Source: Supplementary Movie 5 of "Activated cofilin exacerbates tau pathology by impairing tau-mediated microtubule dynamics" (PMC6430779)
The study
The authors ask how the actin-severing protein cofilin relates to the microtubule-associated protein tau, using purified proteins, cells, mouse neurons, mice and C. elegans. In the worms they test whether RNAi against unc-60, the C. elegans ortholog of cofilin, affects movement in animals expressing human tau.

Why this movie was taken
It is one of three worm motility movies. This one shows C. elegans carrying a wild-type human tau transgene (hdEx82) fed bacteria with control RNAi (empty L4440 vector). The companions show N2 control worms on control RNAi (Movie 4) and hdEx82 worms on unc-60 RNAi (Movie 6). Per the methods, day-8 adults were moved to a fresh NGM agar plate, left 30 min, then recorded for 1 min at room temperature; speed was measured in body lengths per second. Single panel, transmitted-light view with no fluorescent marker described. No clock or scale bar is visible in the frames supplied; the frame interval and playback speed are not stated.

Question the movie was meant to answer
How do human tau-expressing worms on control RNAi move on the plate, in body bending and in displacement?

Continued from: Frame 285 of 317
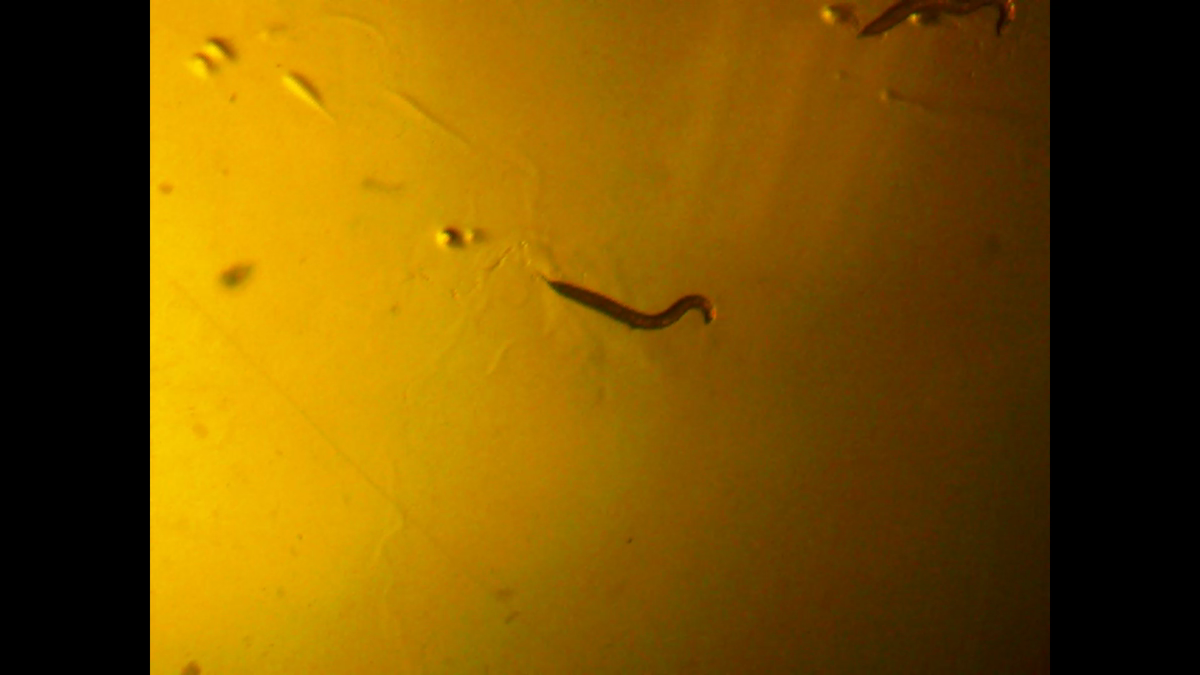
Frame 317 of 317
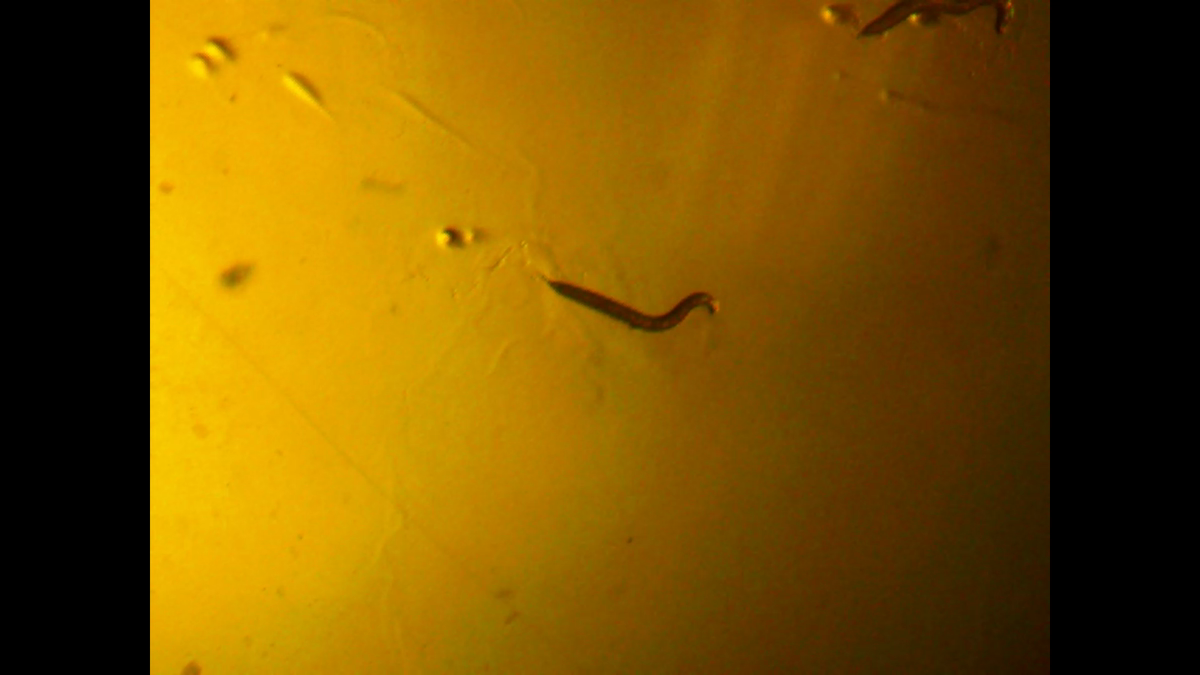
The worm begins to open its head hook as the bends behind it keep moving forward: the presumed head tip lifts gradually while the anterior arch shifts to the very front of the body. The mid-body bend advances a further 4 percent of body length toward the head and deepens slightly. The hook therefore probably opens because its bend is running off the nose, with contraction on the opposite side approaching from behind. The movie ends before the head has swung back, so no rhythm is shown.

A bend passing headward is the pattern of backward crawling, yet the pointed tail stays put and the posterior third takes almost no part, so no thrust results. The neighbour essentially holds its posture.

Over the whole recording, this tau-expressing animal bent the front half of its body slowly: the mid-body bend moved from about half to over 60 percent of the way from tail to head and grew from about 36 to 65 degrees, while the tail moved less than 1 percent of body length. No head-to-tail wave appeared. That fits weak motor drive, an incomplete reversal or failure to recruit the posterior body, but tau, age and rest can be separated only by comparison with many N2 controls, and any cofilin contribution only with unc-60 RNAi animals.

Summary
C. elegans crawls forward when head bends pass backward along the body: ventral-cord motor neurons alternately contract and relax dorsal and ventral body-wall muscle, pushing the animal over the agar. In this tau-expressing day-8 adult only the front half worked visibly. The presumed head began sharply hooked to one side (frame 1), briefly curled tighter, then opened gradually (frames 41–116). After a short pause around frames 113–128, it nearly straightened by frame 165, crossed to the opposite side by frame 205, bent deeper at frame 245 and hooked inward by frame 285. By frame 317 the hook was opening again. From about frame 165 the mid-body bend and the opposite bend in front of it moved slowly toward the head together, and the mid-body bend grew from about 36 to 65 degrees over the movie. This is the direction of a backward-crawling wave [PMC5780044], but the posterior part and pointed tail stayed in place, and no wave travelled tailward. The neighbour turned its front end down, mainly after frame 41, without crawling. Motor output and muscle contraction therefore persisted in the front half, but did not produce locomotion. Frame timing is unstated, so I cannot give seconds.

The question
The movie answers partly. The central worm makes a slow head swing to the opposite side and the start of a return, with a slow headward shift of its anterior bends. Displacement is essentially nil: the tail moves less than 1 percent of body length. The companion N2 worm on control RNAi passes regular waves from head to tail, one cycle in about 75 frames, and travels about 1.4 body lengths in 260 frames. The companion hdEx82 worm on unc-60 RNAi uncoils its body and shifts its centre by only roughly a seventh of a body length. These single animals fit slower movement with tau, as reported for other neuronal tau worms [PMC4847334], but do not measure the strain or separate tau from rest, and one worm cannot show a cofilin effect.

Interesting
1. Bending reaches mid-body but not the posterior. Posterior motor neurons or muscle may fail first, or command drive may simply be weak. The pattern is clear; the cause is uncertain. Touch the animal, or activate cord motor neurons or body muscle optogenetically: a wave after touch would favour low drive, whereas response only to direct muscle activation would favour neuronal failure.

2. The head swing is slow and mostly one-way (frames 41–285), far slower per frame than in the N2 movie. Head motor neurons may fire weakly, or aged muscle and cuticle may resist bending. I am confident of the sequence, less so of the speed without stated timing. Record timed head curvature with muscle calcium imaging in age-matched N2 and tau worms.

3. The mid-body bend moves headward by about 13 percent of body length while the tail stays still. This may be an incomplete reversal wave, or the mid-body may be levered passively by the head. The shift is clear; its cause is not. Image calcium in the A-class (backward) and B-class (forward) motor neurons together with mid-body muscle: A-class activity preceding the shift would favour a reversal programme.

